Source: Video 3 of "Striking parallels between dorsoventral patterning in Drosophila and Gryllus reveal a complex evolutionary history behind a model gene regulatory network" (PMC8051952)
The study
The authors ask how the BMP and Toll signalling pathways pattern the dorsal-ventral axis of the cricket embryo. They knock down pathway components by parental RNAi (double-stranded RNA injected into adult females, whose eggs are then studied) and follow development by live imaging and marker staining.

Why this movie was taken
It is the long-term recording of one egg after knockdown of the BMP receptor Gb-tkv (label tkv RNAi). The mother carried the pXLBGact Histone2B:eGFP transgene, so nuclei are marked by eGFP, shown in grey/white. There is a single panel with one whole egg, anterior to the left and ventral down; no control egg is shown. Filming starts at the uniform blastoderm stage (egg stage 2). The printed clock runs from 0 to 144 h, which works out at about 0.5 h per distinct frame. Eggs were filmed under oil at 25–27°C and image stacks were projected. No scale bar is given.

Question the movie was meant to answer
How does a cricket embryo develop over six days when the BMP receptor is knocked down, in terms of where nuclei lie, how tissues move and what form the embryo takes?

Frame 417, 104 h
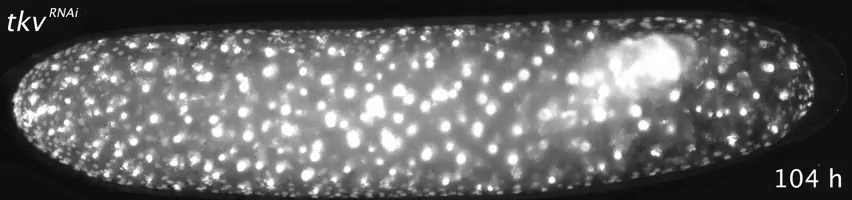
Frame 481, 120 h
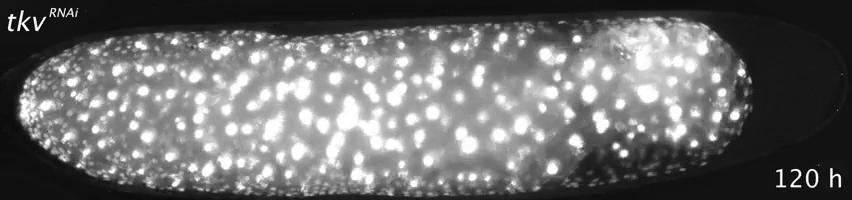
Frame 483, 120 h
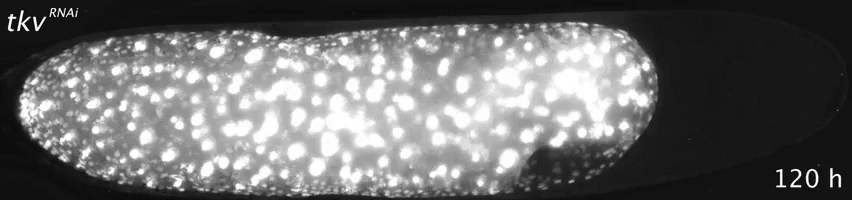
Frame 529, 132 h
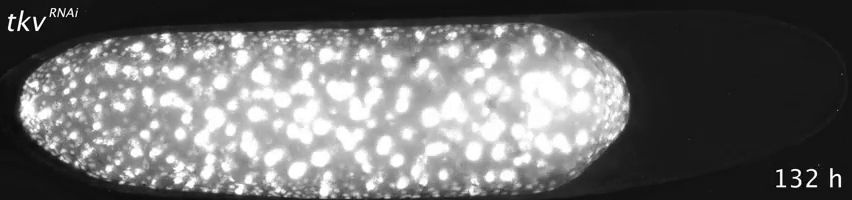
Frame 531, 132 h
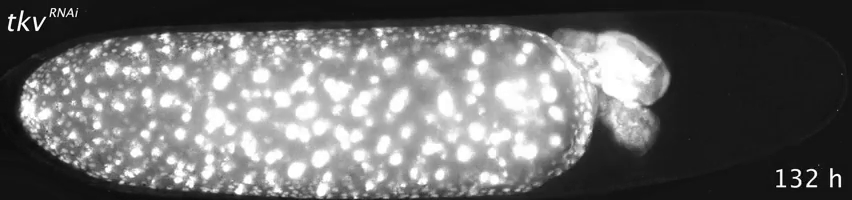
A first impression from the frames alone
Late contraction is stepwise: slow creep broken by sudden jumps. Seen: slow retraction until 120 h, then about an eighth of the length lost in one recorded step, a near stall, a second abrupt shortening with emergence at the 132 h reading, and another step at 139-140 h followed by sustained shortening. Anterior nuclei barely move at the 120 h step, which argues against a missing time block. Inference: a contractile or stretched envelope loads against adhesion or trapped fluid and then slips, or it contracts in discrete episodes. Passive fluid release is an alternative.

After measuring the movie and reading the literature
One cricket egg's yolk retracts in sudden jumps
In one cricket egg lacking a BMP receptor, the membrane-wrapped yolk crept back slowly for about 20 hours, lost about an eighth of its length within one half-hour image interval, stalled for about 11 hours, and moved abruptly again when the embryo came out; why it jumped is untested.

What cannot be settled comes first. The cause of the jumps needs minute-scale filming, an acquisition log, measures of tension, adhesion or myosin, and more tkv eggs; none exists here. The finding rests on one egg.

In many insects the serosa, the outer membrane around the yolk, opens and contracts late in development and the embryo is drawn out of the yolk (katatrepsis). Here, in an egg with the BMP receptor knocked down, the posterior end of the yolk bag creeps about 2 pixels per half-hour image from 100 to 120 h, never more than 6. It then moves 93 pixels in one interval, an eighth of its length, then 19, 4 and 0, and stalls until 132 h. At 132 h the embryo is suddenly outside and the bag shortens about 5%. At 139.5-140 h a 30 pixel move begins irregular, sustained shortening. So the first reader's three abrupt events are there, but only the first is a clear step followed by a stall of the bag itself.

Specks around the shell do not shift. The most anterior nuclear pattern changes across each event by about one ordinary interval; two neighbouring blocks at 120 h would fit about an hour, but tissue strain there confounds them. Shorter gaps are open.

In Video 6, the Toll-deficient egg's anterior end jumps 49 pixels in about an hour and plateaus, with no sign of a gap, while its posterior end withdraws smoothly. The control detaches slowly and then opens within about two hours. A jump before opening is thus seen in one of these two eggs, at the other pole, and jump-stall-opening in neither. Videos 1 and 5 stop too early.

The reader proposed tension that slips, contraction bursts or fluid release. Decay of the first jump leans towards release, but does not show it. Two measurements went against my own first reading of fluid escape: the dark ventral pocket is still present after the jump and shrinks later, and apparent volume, down 10.5-13.2% at the jump, is partly regained as the bag widens, with an error of several per cent. The mechanism is therefore undecided.

The paper reports the 132 h release and shows contracted end states with the embryo inside or outside; the 120 h jump and stall were not found in what I examined. Abrupt rupture and autonomous serosal contraction are known in Tribolium. What is left is one unreplicated cricket egg in which strong shortening precedes emergence by twelve hours.

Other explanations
1) Burst of serosal contraction rather than release of stored tension: about 35%. For: event 3 passes into sustained irregular shortening; slight acceleration (-3,-6) precedes event 1. Against: event 1 decays to an 11 h stall with strain concentrated posteriorly. 0.5 h sampling cannot decide.
2) Passive fluid leak as sole cause: about 8%. For: apparent loss of 7-13%. Against: pocket outlasts the jump; partial regain; a leak still needs driving tension.
3) Missing time block of an hour or more: about 5%. Most anterior block says no at all three events; two blocks at event 1 are compatible with about 1 h but are strained. A gap of about an hour would still leave the move far faster than the creep.
4) Handling or stage shift: under 3%; specks fixed.
5) Segmentation or gain artefact: about 1% for the length jump; substantial for the volume figure.
6) Damage from oil or six days of light as a contributor: about 20%. For: single egg. Against: the brightfield Toll1 RNAi egg also jumps; classes III/IV are common end states.

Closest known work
Nearest: PMC4786423 (opened, passages): Tribolium extraembryonic membranes actively rupture and withdraw, onset 'very abrupt', serosa contracts autonomously; notes hemimetabolous katatrepsis pulls the embryo out of the yolk. Left as new: a jump and an 11 h stall before emergence, in 1 cricket egg.
PMC8051952 (source, opened): same movie; contraction, detachment and release described, kinetics not found.
PMC12538966 (opened, passages): repeated back-and-forth contraction waves before rupture in Tribolium; differs, not lasting shortening.
PMC4117572 and PMC9574626 (opened, passages): serosal rupture, contraction and compaction; no step and stall in the passages read.
PMC6231767 (abstract only): pause then release of serosa spreading in Megaselia; expansion, not contraction.

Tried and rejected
Rejected: duplicate frames as cause; stage drift; a time gap of an hour or more as the likely cause. Withdrawn from my first draft: 'constant width' and 'volume does not recover' (a check shows widening and partial regain), and pocket disappearance as support for fluid escape (it follows the jump). A 22 px jump at 39 h in the control trace was a threshold artefact. A 699 px plateau and tip values after frame 528 in a check are a column cap and the embryo and were not used; low-threshold (28) tips are corrupted by haze. Control gap test inconclusive. Searches for katatrepsis kinetics found no time course; classical cricket staging and blastokinesis papers were not found in the searched collection.

